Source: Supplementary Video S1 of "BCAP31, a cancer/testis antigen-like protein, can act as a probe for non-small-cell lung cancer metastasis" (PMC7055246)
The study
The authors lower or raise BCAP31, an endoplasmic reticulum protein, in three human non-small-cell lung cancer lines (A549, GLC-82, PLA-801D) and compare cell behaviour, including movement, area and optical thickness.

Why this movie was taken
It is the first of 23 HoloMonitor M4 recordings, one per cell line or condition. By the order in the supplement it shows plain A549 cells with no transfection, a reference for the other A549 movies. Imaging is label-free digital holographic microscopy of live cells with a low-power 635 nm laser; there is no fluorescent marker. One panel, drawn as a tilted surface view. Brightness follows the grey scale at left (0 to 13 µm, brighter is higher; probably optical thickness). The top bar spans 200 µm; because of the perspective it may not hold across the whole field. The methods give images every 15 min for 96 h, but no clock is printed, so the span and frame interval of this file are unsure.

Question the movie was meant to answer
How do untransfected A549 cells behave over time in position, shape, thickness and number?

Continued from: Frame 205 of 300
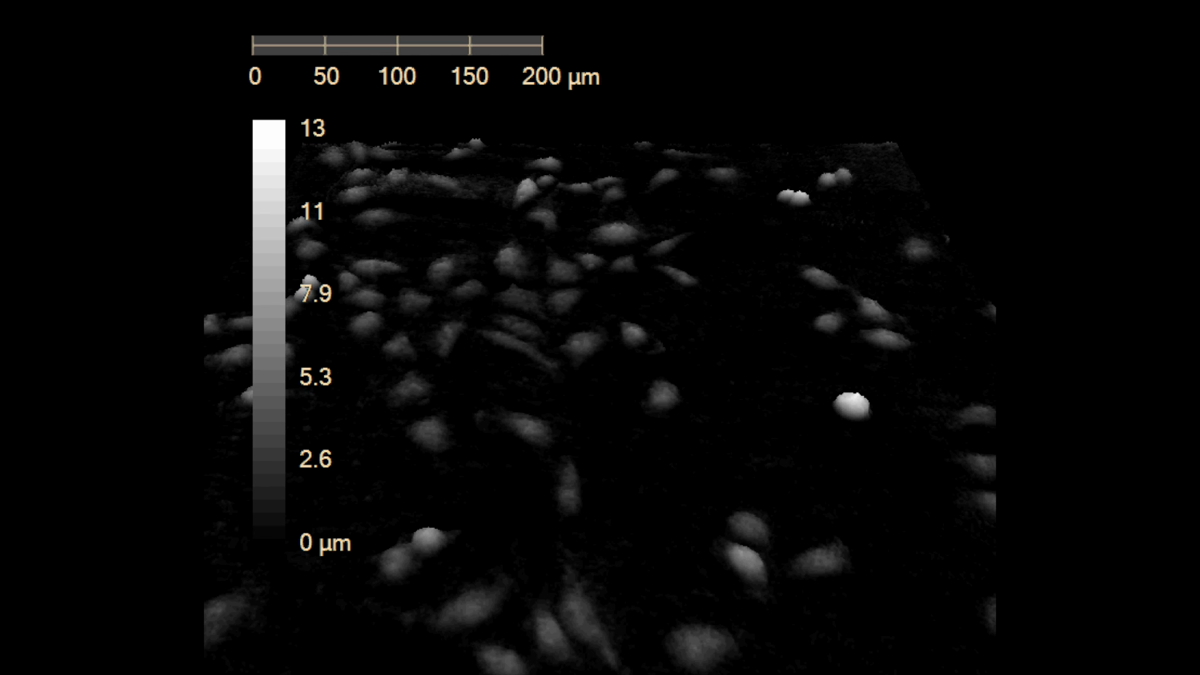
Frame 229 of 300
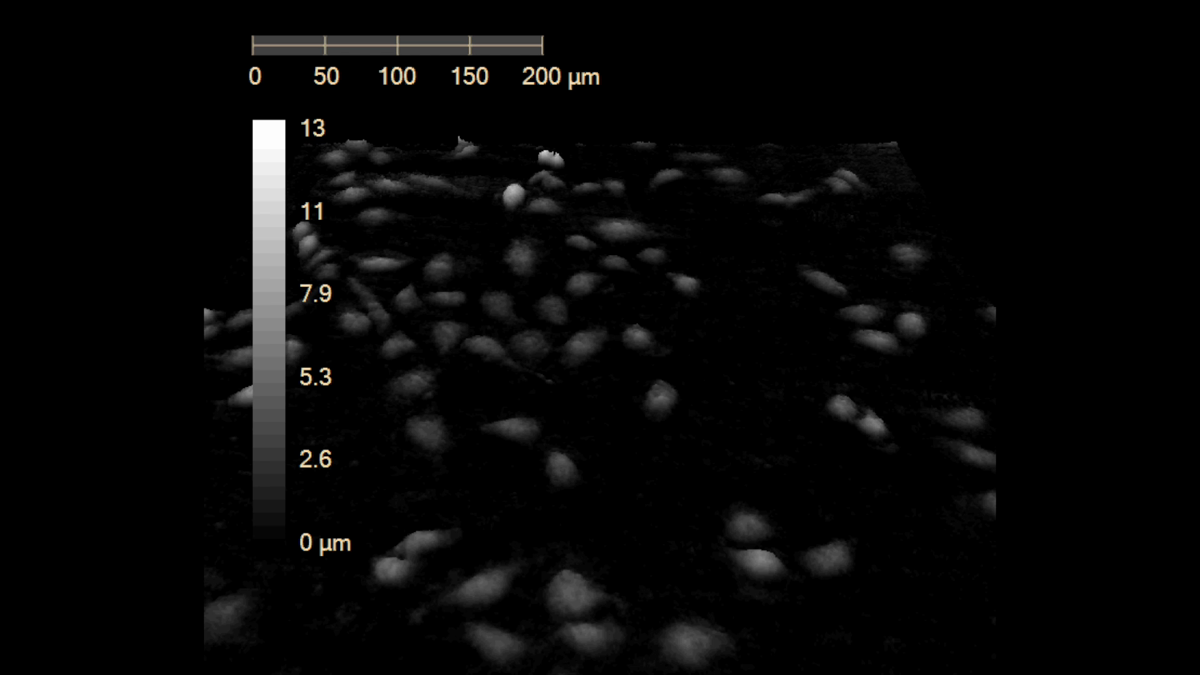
The A549 culture completes one pending division while its crawlers retract their rears. The tall right-hand sphere cleaves early into two similar daughters, confirming mitosis; they lower gradually but still touch, probably because readhesion lags behind cleavage. The two-lobed far-right cell loses its thickness and draws out into a long, low form whose two parts are still joined, so division is likelier but separation is not complete. In the upper group, the cell that rose earlier becomes a compact, thick oval with a tapered end, and a neighbour farther back rises sharply, perhaps with two lobes at the end. Both are probably rounding toward or through mitosis, but neither division is clear.

In the central cluster, a long spindle abruptly gathers its body at one end late on, leaving a fine thread behind. This fits myosin-driven rear retraction with some adhesions still holding. The thin-sheet cell's body closes on its former arc, becoming a teardrop, and the cell behind shortens. The left-foreground sisters swap states: the thick one flattens while the other thickens, so spreading remains reversible.

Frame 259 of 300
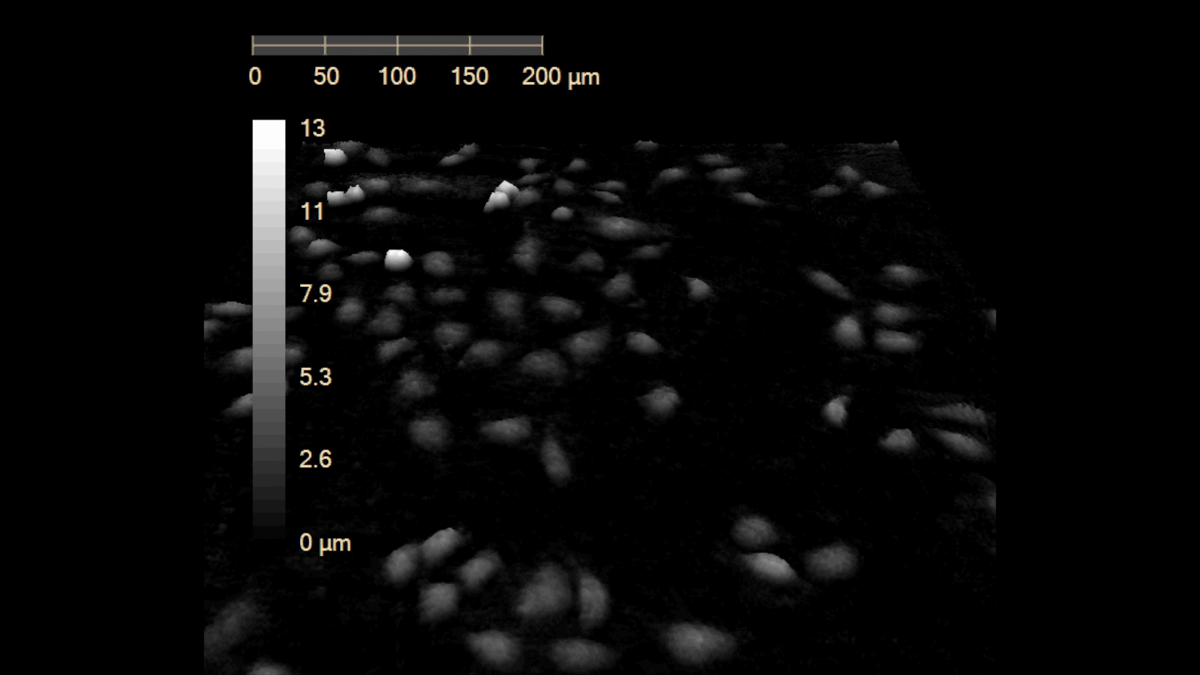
The A549 culture enters another cluster of mitoses, and one is visible from start to finish. Beside the left-foreground sisters, a low cell stretches out, draws in, becomes a tall sphere and cleaves into two bodies that are already lowering and separating, all within five successive images, about an hour if these are 15 min apart. Rounding and recovery are both quick here, probably because cortical tension gives way promptly to renewed adhesion.

In the upper group, the pending tapered cell first becomes a full, tall sphere, then holds that state for several images before dividing at the end, whereas its two-lobed neighbour soon becomes two low bodies. Both mitosis calls are supported, with different timing. The drawn-out far-right pair now parts into low bodies, settling that division. At the back left, one cell rises and splits late; a left-group cell becomes a sphere and a far-edge cell rises, both probably entering mitosis.

The right-hand daughters finally part. The central spindle's thread disappears early, supporting release of its last rear adhesions. The former thin-sheet cell stalls, its taper switching sides before it becomes compact, so its polarity is not fixed. The isolated central cell still stays put.

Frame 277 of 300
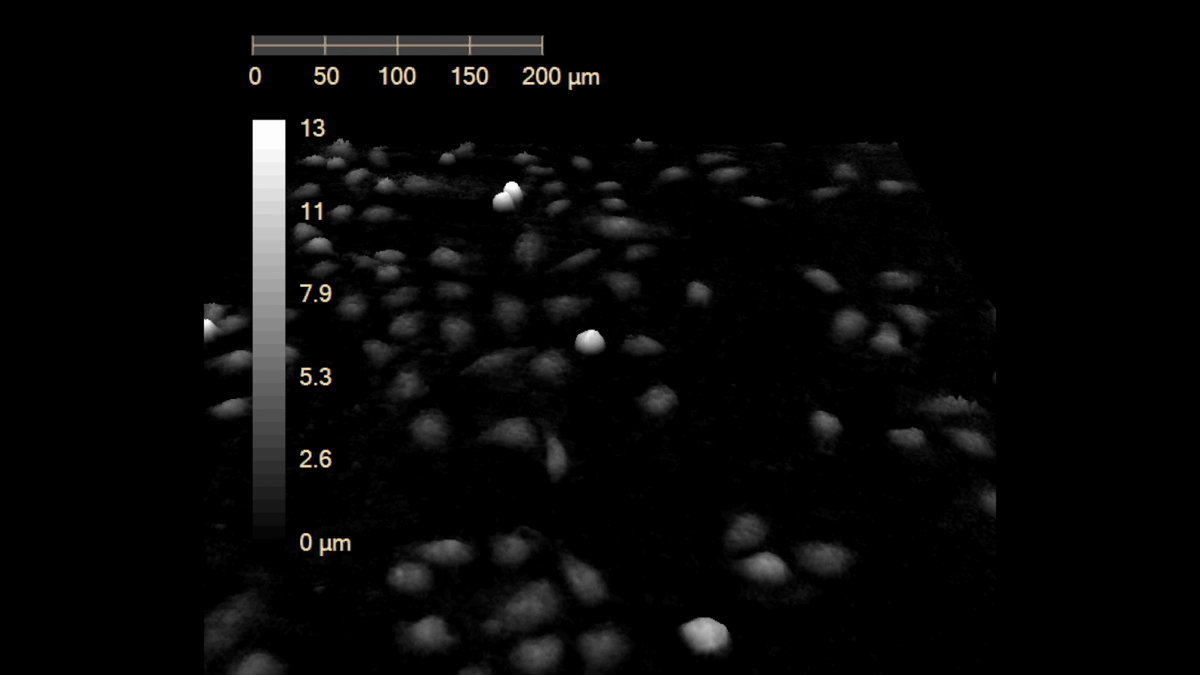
The A549 culture completes its pending divisions while new cells round up. The left-group sphere cleaves early into two bodies that lower and part quickly, confirming mitosis; the thick far-edge cell drops to what look like two low bodies, a likelier but less clear division. The back-left daughters also flatten, yet the upper-group pair stays tall and becomes more distinctly spherical, again suggesting that readhesion, not cleavage, sets the slow step.

Late on, a low, triangular cell in the central cluster becomes a tall sphere between one image and the next, and a broad foreground cell contracts and thickens just as abruptly. Both are probably entering mitosis through cortical tension and swelling pressure, as measured in other cells (PMC4148660), but neither has split.

In the left-foreground cluster, one cell stretches inward, then gathers its body behind a faint new arc, probably a lamellipodium, so another cell adopts the thin-fronted crawling seen earlier in the thin-sheet cell, the right-hand crawler and the upper group. Its neighbours spread apart, while the isolated central cell still stays put.

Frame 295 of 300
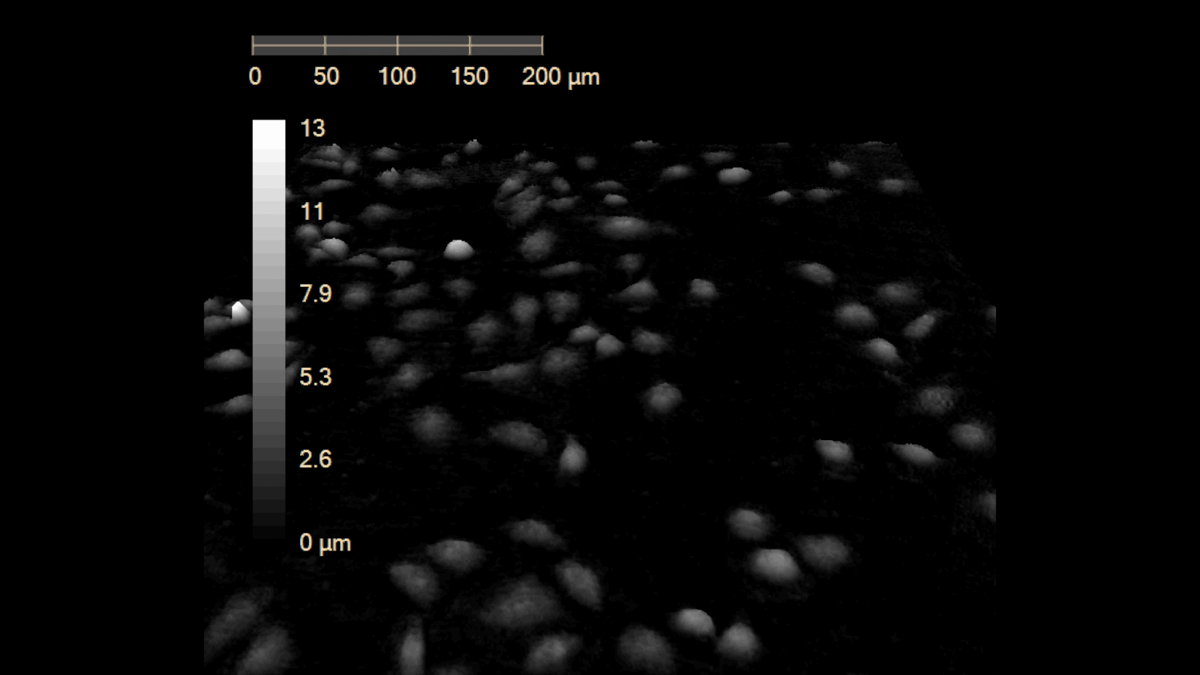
The A549 culture completes both pending divisions as another cell rounds up. The central-cluster sphere lengthens into an oval, then cleaves into two bodies that are lower by the end, a sequence that fits spindle-driven anaphase elongation followed by furrow closure. The broad foreground cell first rounds up further, then splits into two similar bodies that draw apart, confirming mitosis.

The long-tall upper-group pair finally loses thickness, ending as a low, rough patch in which the daughters are hard to separate. The drop is rapid once it begins, so the delay probably lies in starting adhesion rather than in spreading itself. Late on, a low cell in the upper-left group abruptly becomes a tall sphere, probably entering mitosis. A very thick left-edge cell shifts inward without a clear split, so it could be mitotic or weakly attached.

The left-foreground cell loses its leading arc as it elongates, suggesting lamellipodial remodelling; a nearby spindle shortens into a teardrop. The isolated central cell still stays put.

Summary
A549 cells alternate between two mechanical states. Attached cells are low and often polarised: they crawl, probably by actin-driven protrusion and myosin-driven rear retraction. Mitotic cells round up and thicken, cleave, and then respread as adhesions are rebuilt. Staggered divisions run throughout, about two dozen in all: early pairs form by frame 31; the dome seen at frame 73 divides by frame 91; the tall left-foreground sphere cleaves between frames 121 and 145; a full cycle occurs between 229 and 259; and two more divisions finish between 277 and 295. Respreading ranges from quick to slow. The curved chain loosens by frame 55, and contacts stay reversible. One cell crawls behind a thin front from about frame 55 to 205, then loses that polarity by 259; thin fronts also appear on an upper-group cell, a right-hand crawler and a left-foreground cell. The left and central areas fill in with low cells, yet open substrate remains at frame 295. Each image is held for six frames, so the file contains only 50 time points; at the stated 15 min per image it spans about 12 h, not the full 96 h. No clock confirms this, but rounding that lasts only a few images and the pace of growth both fit it.

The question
The movie answers partly. Position: most cells shift locally and rearrange; a few crawl persistently (frames 55–205). Shape: cells switch reversibly among spindle, triangular and compact forms. Thickness: most stay low, about 4 to 8 µm on the printed scale, with peaks above 11 µm mainly around mitosis (frames 73, 121, 277). Number: the visible population rises from about 60 to about 90 cells, roughly one-and-a-half-fold, through division plus movement across the edges. Over about 12 h this is close to what the known A549 doubling times of 19 to 27 h predict (PMC6039982, PMC1368995, PMC2657126), so growth looks normal rather than slow. Perspective and overlap prevent reliable speeds or areas, and one movie cannot show variability.

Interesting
Daughters respread on different schedules. The dome's daughters stay compact from about frame 79 until shortly before 121, some six images or about 1.5 h; others flatten within one or two images, and sisters often differ. Adhesion restart may be a variable step: in other cells, mitotic integrins bind matrix but cannot couple to actomyosin, which prevents spreading during mitosis (PMC10104879). The delay is clear; its cause here is a guess. Paxillin and actin reporters on varied matrix densities could test it.

A right-hand cell crawls inward behind a thin front until about frame 175, stops, thickens modestly, and rounds up at frame 205 before dividing. Migration may be switched off ahead of mitotic rounding, but this is one clear case; tracking many cells backward from division, with a cell-cycle reporter, would test it.

The isolated central cell stays near its starting place and undivided throughout, never thickens, and slowly widens its footprint by about a third. Twelve hours is shorter than one A549 cycle, so it need not be quiescent or senescent; FUCCI imaging over a longer run would tell. In contrast, the right-foreground cell rises from about 7 to 10 µm by frame 139 and subsides without dividing. This could be transient contractility, weakened adhesion or an abandoned division. A histone reporter with a myosin activity sensor would distinguish these, and it matters if thickness is used to count mitoses.

